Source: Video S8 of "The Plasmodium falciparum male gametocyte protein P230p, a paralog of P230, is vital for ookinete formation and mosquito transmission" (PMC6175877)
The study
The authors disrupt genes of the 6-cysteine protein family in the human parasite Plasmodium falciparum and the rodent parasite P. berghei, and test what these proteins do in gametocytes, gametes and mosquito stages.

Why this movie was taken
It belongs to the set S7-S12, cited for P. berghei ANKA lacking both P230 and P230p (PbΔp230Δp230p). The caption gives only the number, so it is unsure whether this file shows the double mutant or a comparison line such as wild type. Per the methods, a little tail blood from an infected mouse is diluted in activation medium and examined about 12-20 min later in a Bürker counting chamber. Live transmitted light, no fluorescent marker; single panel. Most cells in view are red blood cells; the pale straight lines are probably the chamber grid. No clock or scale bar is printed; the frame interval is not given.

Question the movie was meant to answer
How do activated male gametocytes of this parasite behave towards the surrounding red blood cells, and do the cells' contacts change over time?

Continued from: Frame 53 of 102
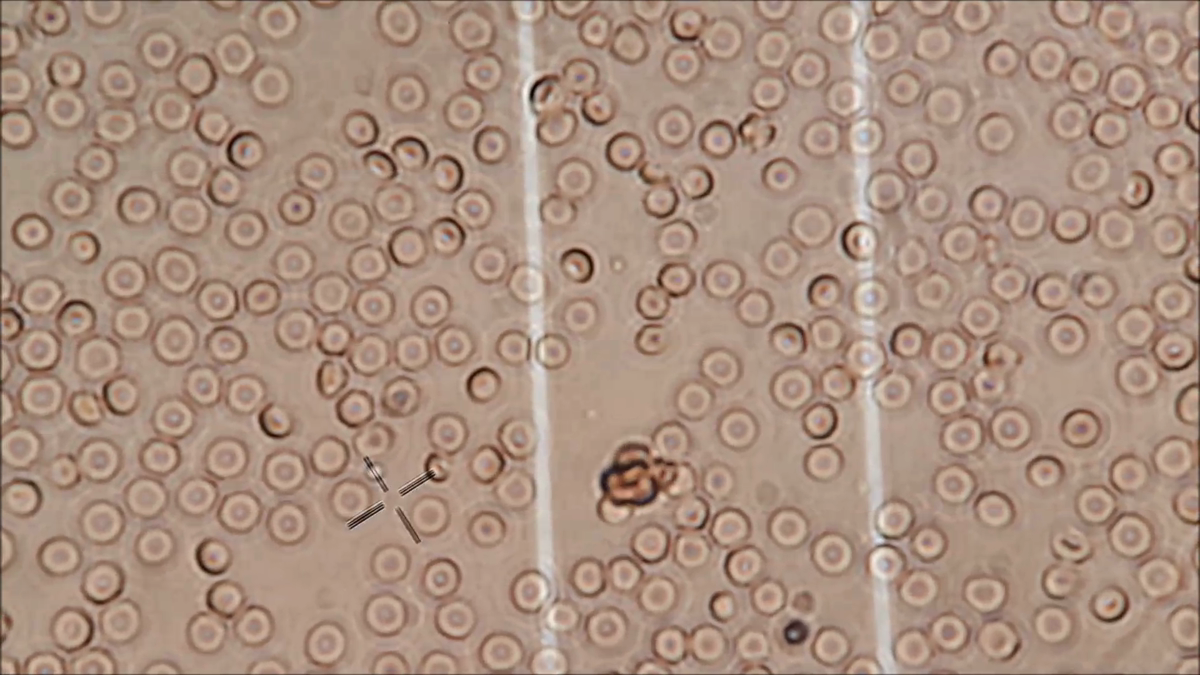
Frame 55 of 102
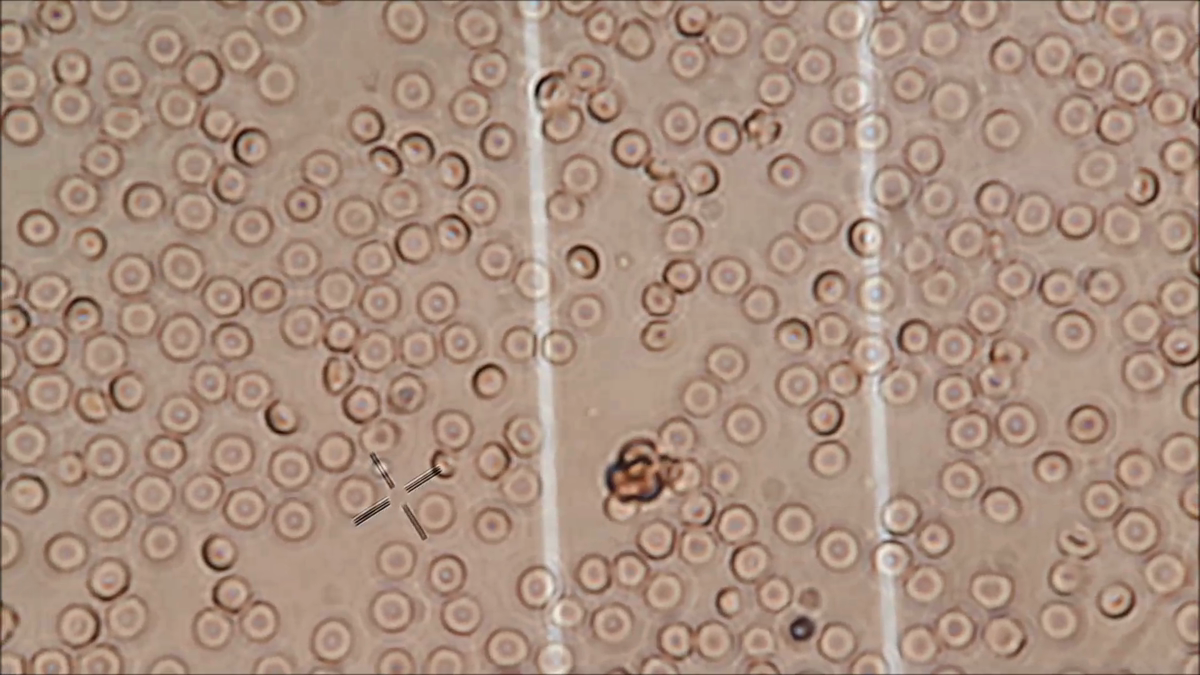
The exflagellation centre keeps kneading its core cells, and the flattened shape it had reached does not last. Over two time points, the oval with its narrow slit shortens into a rounder, mottled body, so the flattening was probably another passing pose of elastic red cells under changing pulls, or of overlapping cells tilting. The rounder cell changes with it: the faint outline pressed against the core becomes a taller, darker-edged arch standing clear of it. This suggests it was not being steadily drawn over the core, as I had considered, but rocks on an attachment that still holds.

The folded cell changes little, staying a small loop beside the core, so the load again falls unequally on the attached cells. The centre does not swivel further, and no cell joins or leaves. Its pale neighbours move only with the grid. The gametes presumed to drive this remain unresolved.

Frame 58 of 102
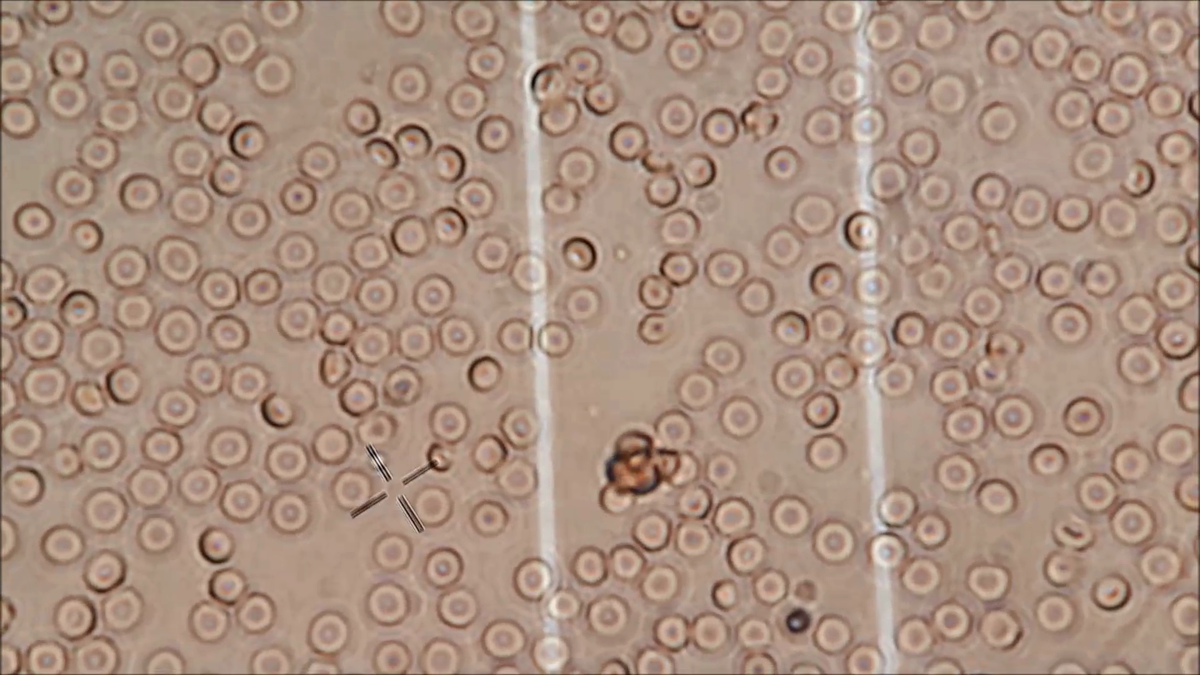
The exflagellation centre stays active but makes only small adjustments, mainly where its attached cells meet the core. The core keeps its mottled, compact form while its inner dark lines rearrange, and ends slightly rounder, with more of the pale cell beneath its edge uncovered. The rounder cell remains an arch standing clear of the core and opens a little wider. The folded cell changes from a small loop to a more angular, wedge-like outline, still joined at its inner end, so it is probably being pulled or tilted there.

These modest, local changes fit gametes tugging on individual red-cell membranes with little net turning force, and the centre neither swivels nor travels relative to the grid. The gametes themselves remain unresolved, so a lull in beating cannot be told apart from pulls that cancel. No cell joins or leaves, and the pale neighbours stay round and in place, so the same selective contacts hold through this quieter stretch.

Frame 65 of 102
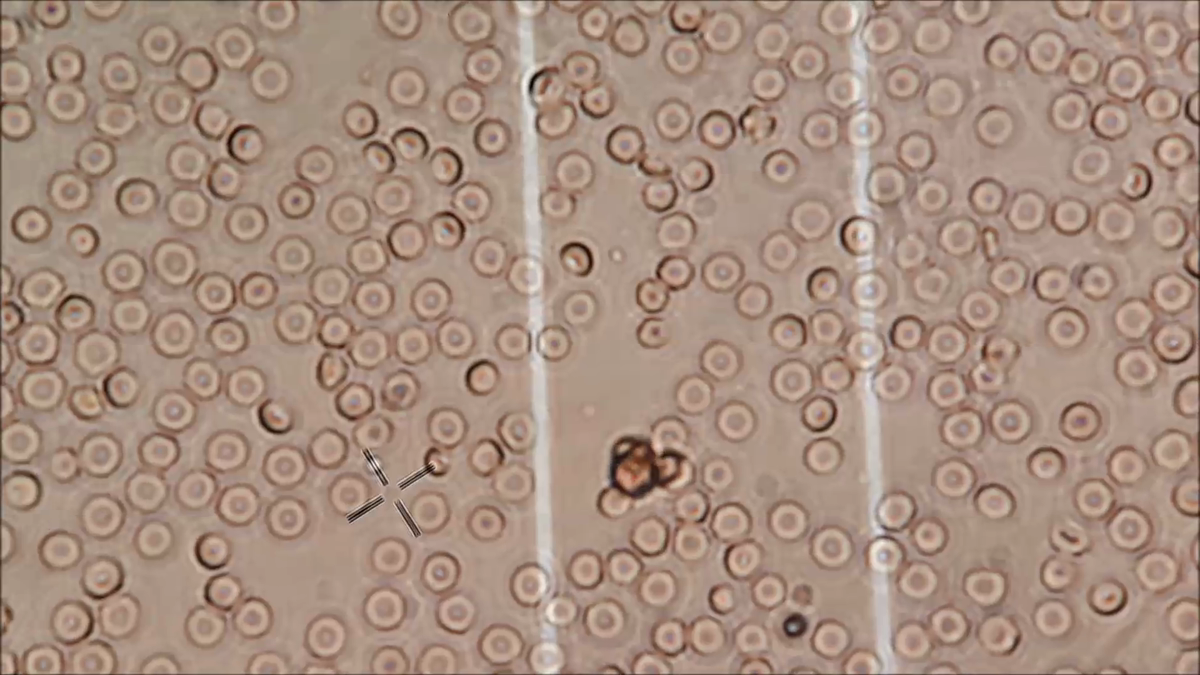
The exflagellation centre leaves its quiet stretch and packs its attached cells tightly again. At first the rounder cell spreads from an arch into a broader, fuller face over the core. In the second half of the interval it narrows stepwise to a small, dark-edged cap, while the core beneath rounds into a taller oval with a heavy dark rim. This return to a cap supports rocking on a lasting attachment, as the cell has now opened and closed several times. Beating gametes have probably tilted it edge-on or drawn it inward, but they remain unresolved.

The folded cell varies too, from a wedge to a small box-like outline and then a dark arch, always joined to the core at its inner end. Both side cells therefore end close in and steeply tilted, suggesting that pulls on them briefly coincide. The centre does not swivel clearly, no cell joins or leaves, and the pale neighbours stay round, so the contacts outlast this renewed straining.

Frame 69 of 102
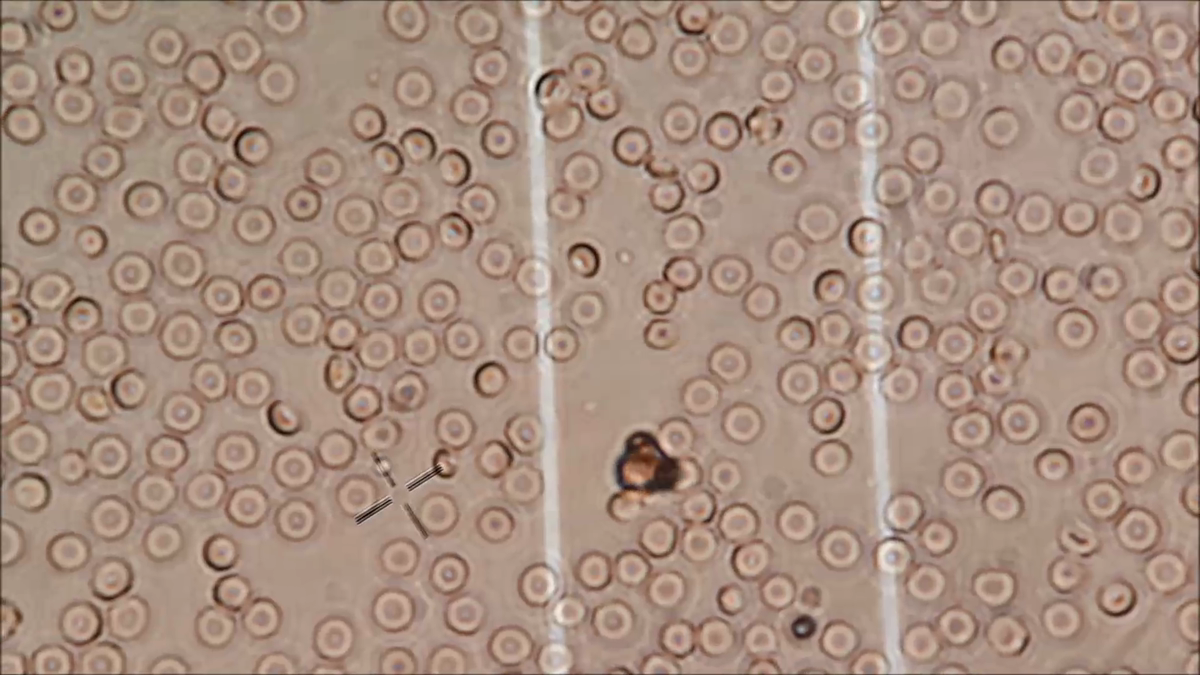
The exflagellation centre draws its folded cell tightly against the core, in one steady progression rather than the usual back-and-forth. That cell begins as a small arch with a pale interior, narrows at each time point, and ends as a solid dark mass with no visible boundary from the core. It has probably been tilted edge-on and pressed in by gametes beating against it. Light then crosses more haemoglobin and steeper membrane, which darkens it, so the darkening need not mean damage or lysis.

The rounder cell also narrows, from a cap to a small dark-edged knob, giving the centre a compact, three-cornered outline. Both attached cells therefore continue the inward packing seen just before, although the gametes remain unresolved.

As the folded cell pulls in, more of the pale neighbour beneath it is uncovered; that cell stays behind, again showing that overlap is not attachment. The pale cell under the core's far edge, which free cells do not copy, begins to slip slightly away from the core at the end. No attached cell is clearly lost, but the folded cell can no longer be outlined separately.

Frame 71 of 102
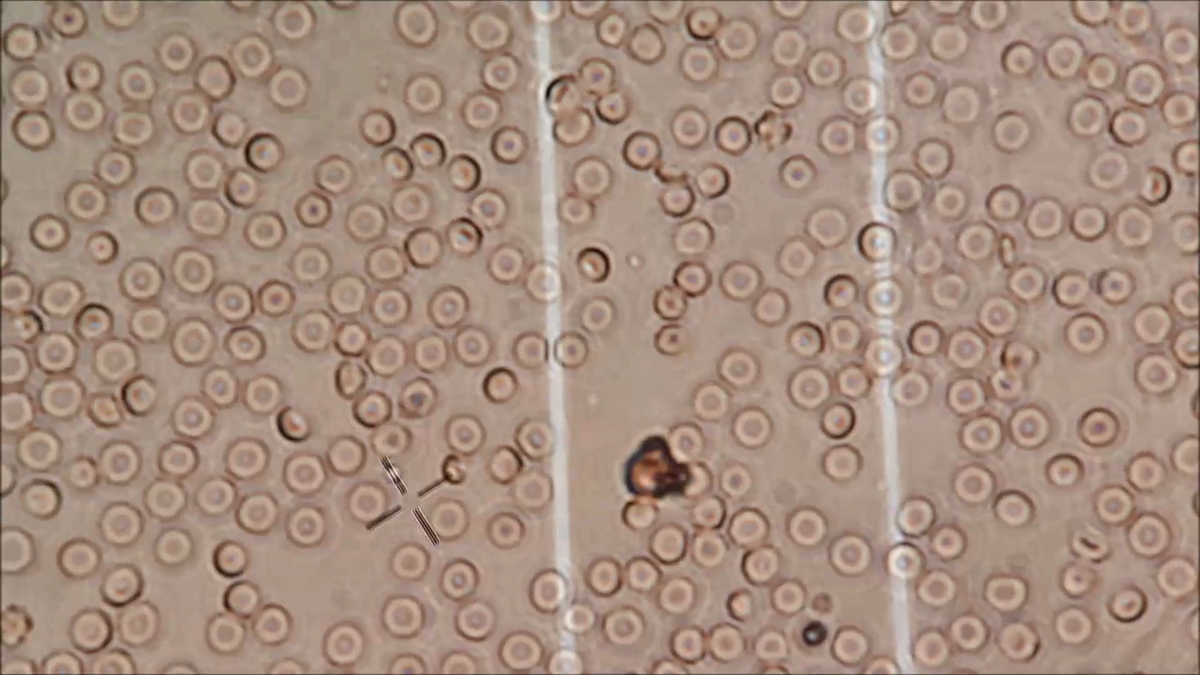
The exflagellation centre packs in further, and the rounder cell now closes up as the folded one did just before. Its small knob still had a pale interior; over two time points that fills in and merges with the core's dark rim, leaving a smooth, solid cap. The cell is probably being tilted fully edge-on and pressed against the core by the beating gametes, which remain unresolved; a stage jolt blurs fine detail here.

The folded cell stays pressed in as a dark mass, but its outer end stands out again as a small knob, so it probably remains a separate attached cell rather than having fused or lysed. Inward pulling on both flanks thus persists for now, though earlier compact poses reopened.

The packing centre also disturbs a neighbour: the pale cell under the core's far edge slips outward and sideways by roughly a seventh of its width, so more of it is uncovered. Other free cells keep their spacing through the jolt, so the core or a gamete has probably pushed it, or let it go after a loose hold. It stays round and is not drawn into the clump. No cell visibly leaves the centre.

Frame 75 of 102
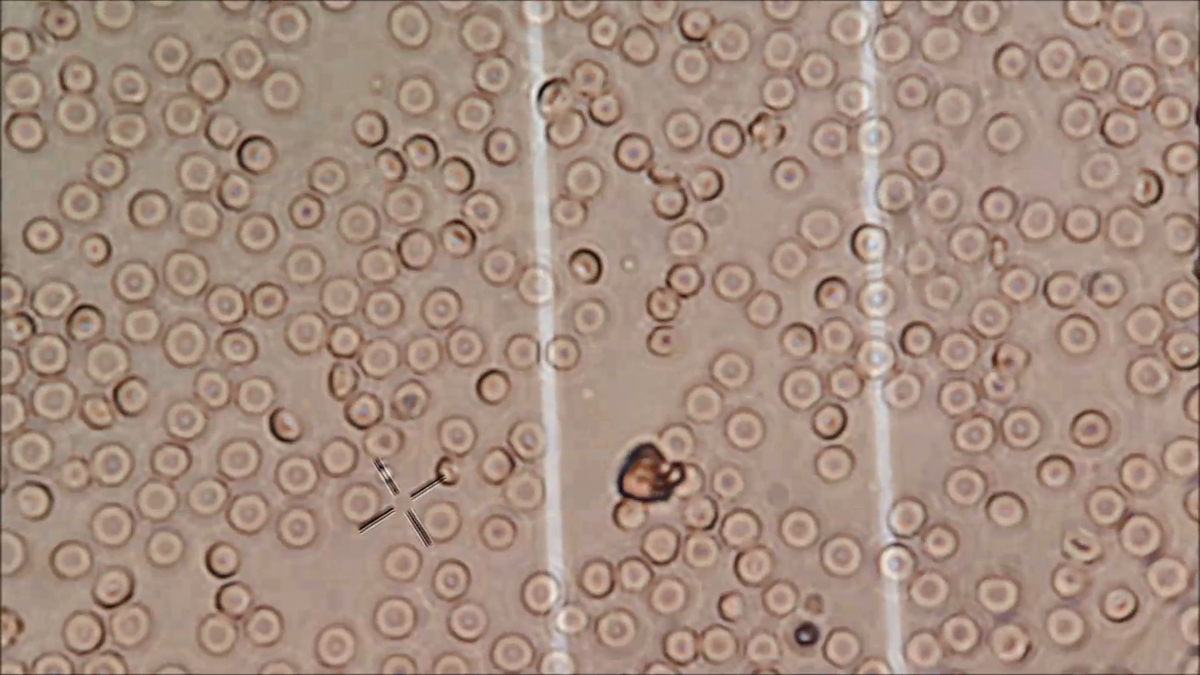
The exflagellation centre lets its folded cell reopen while the rounder one stays packed against the core. Within one time point the dark mass on that flank becomes a small ring with a pale interior, still joined to the core at its inner end. It then leans and narrows into a slanted loop, drawing slightly closer again by the end. This quick recovery shows that the cell was neither lysed nor fused with the core; it had probably been turned edge-on, and its membrane skeleton remains elastic.

The rounder cell does not recover with it. Its cap sinks stepwise into the core's dark rim until the shoulder between them is almost lost, and the whole body becomes more wedge-shaped. The two cells thus fall out of step again, as expected if different gametes pull on each, though none is resolved.

No cell visibly leaves, and the pale neighbours, including the one beneath the loop, stay round and in place. The folded cell's contact has therefore survived its tightest packing so far.

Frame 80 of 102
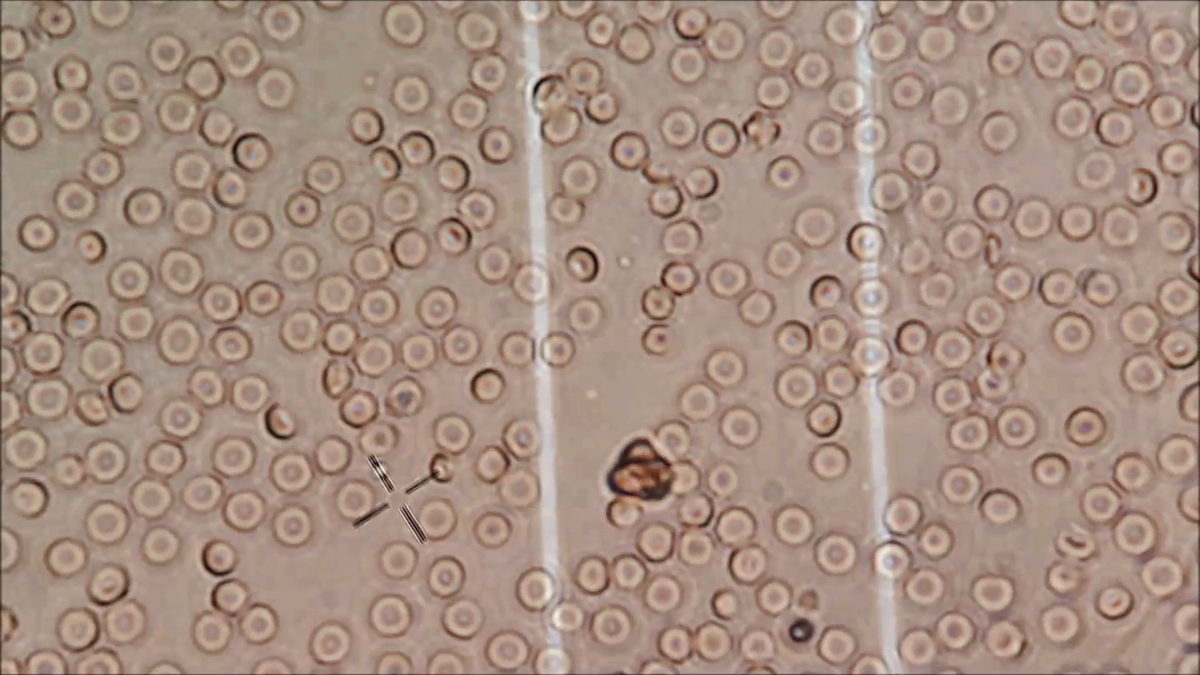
The exflagellation centre reverses the roles of its two side cells: the folded one is drawn in while the rounder one opens out. The folded cell's slanted loop shortens at once and within two time points has merged into the core's flank, uncovering more of the pale neighbour it overlapped, which stays behind. The rounder cell's solid cap persists slightly longer, then lifts into a small arch with a pale interior, set off from the core by a dark line.

That reopening suggests the rounder cell, like the folded one before it, was probably tilted edge-on and not lysed or fused. The near-simultaneous exchange could come from separate gametes pulling out of step, or from a small roll of the whole centre that hides one cell and exposes the other. The gametes remain unresolved, so neither can be excluded.

No cell visibly leaves, although the folded one can no longer be outlined and its attachment is inferred. The rounder cell's contact has outlasted its tightest packing.

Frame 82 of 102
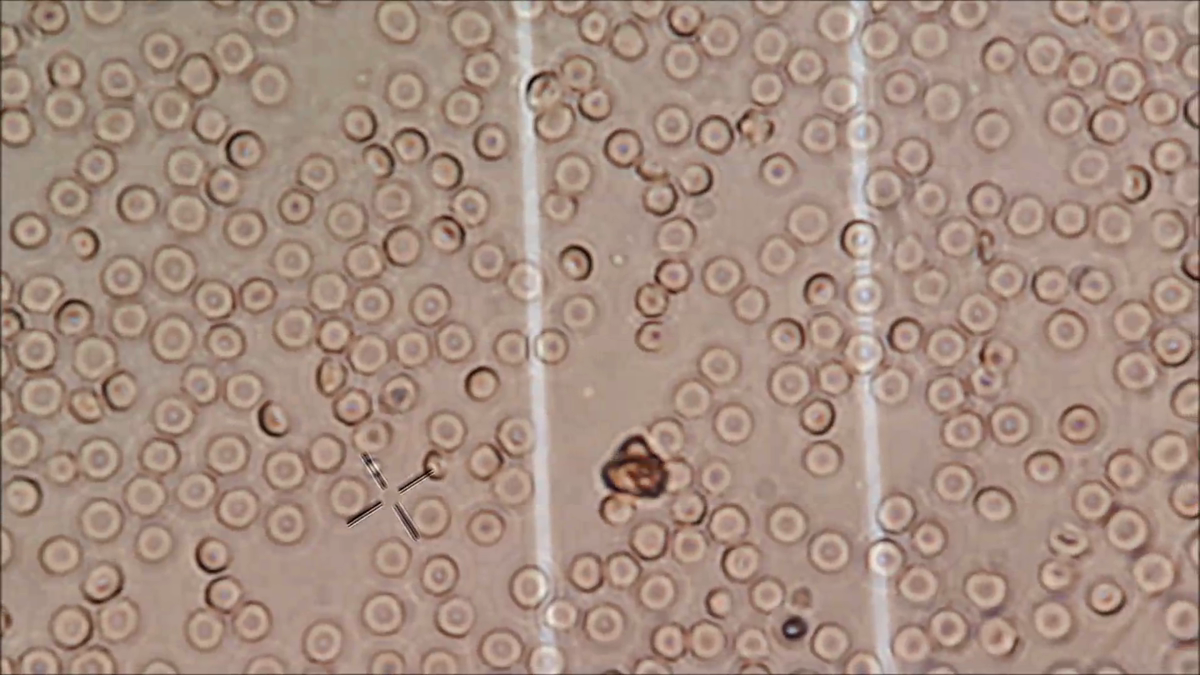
The exflagellation centre makes only a small adjustment, with its attached cells still packed close. The rounder cell stays open as an arch with a pale interior, so its reopening was not a momentary flicker, but the arch becomes narrower and more pointed by the end. The core beneath it shortens slightly, and its inner dark lines redraw into a more ring-like pattern. Male gametes are probably still tugging locally on these membranes with little net turning force, although they remain unresolved and a slight tilt of the overlapping cells would look similar.

The folded cell does not reappear from the core's flank. Its earlier merging gave way to a loop within a few time points, so it is probably still edge-on or hidden, but its continued attachment is inferred, not seen. No cell is seen leaving, and the pale neighbours around the core stay round and shift only with the grid.

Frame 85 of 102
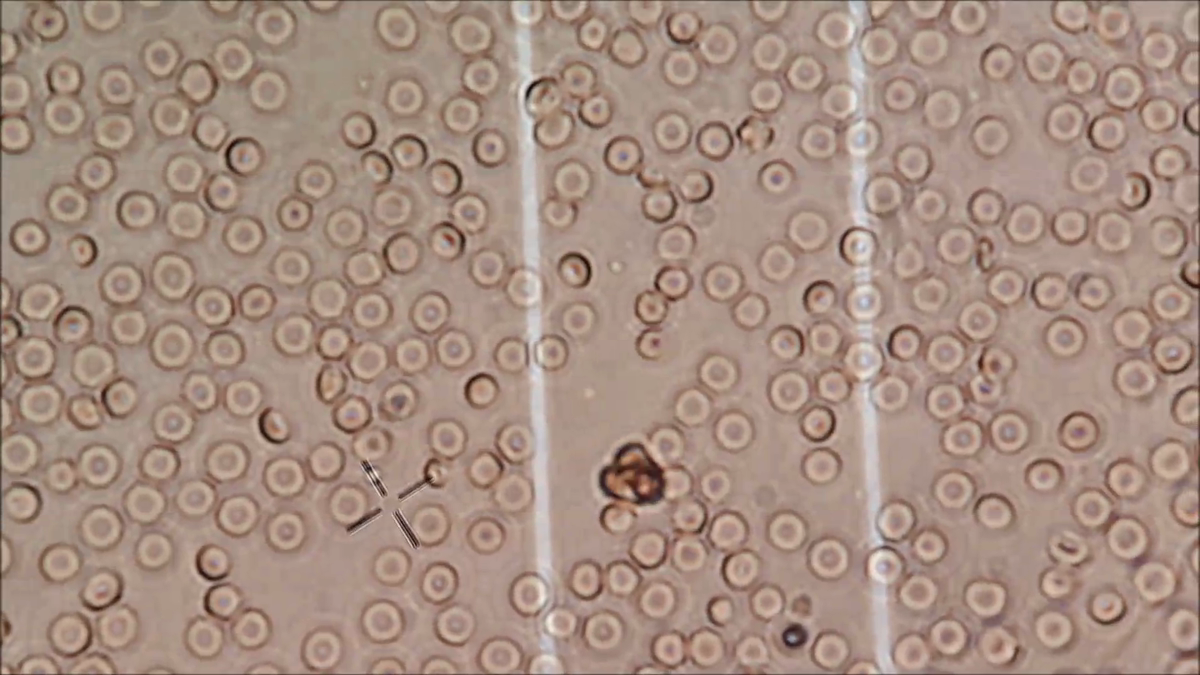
The exflagellation centre starts reshaping its attached cells more strongly again, with the rounder cell leading. Its narrow, pointed arch first flattens under a thick dark upper edge, then opens over the next two time points into a broader, rounded loop with a pale interior. The cell has probably been tipped and then released as the pull of the beating gametes changed direction, so its membrane still recovers elastically on an attachment that holds.

The core changes with it: its ring-like inner pattern breaks into mottled dark lines, and the near-triangular outline becomes three-lobed. The lobe toward the pale neighbours could be the folded cell beginning to stand out again, but no separate boundary is visible, so its attachment is still inferred. Tilting of overlapping cells could also contribute, since the gametes remain unresolved.

No cell is seen joining or leaving, and the bordering red cells keep their shape and shift only with the grid.

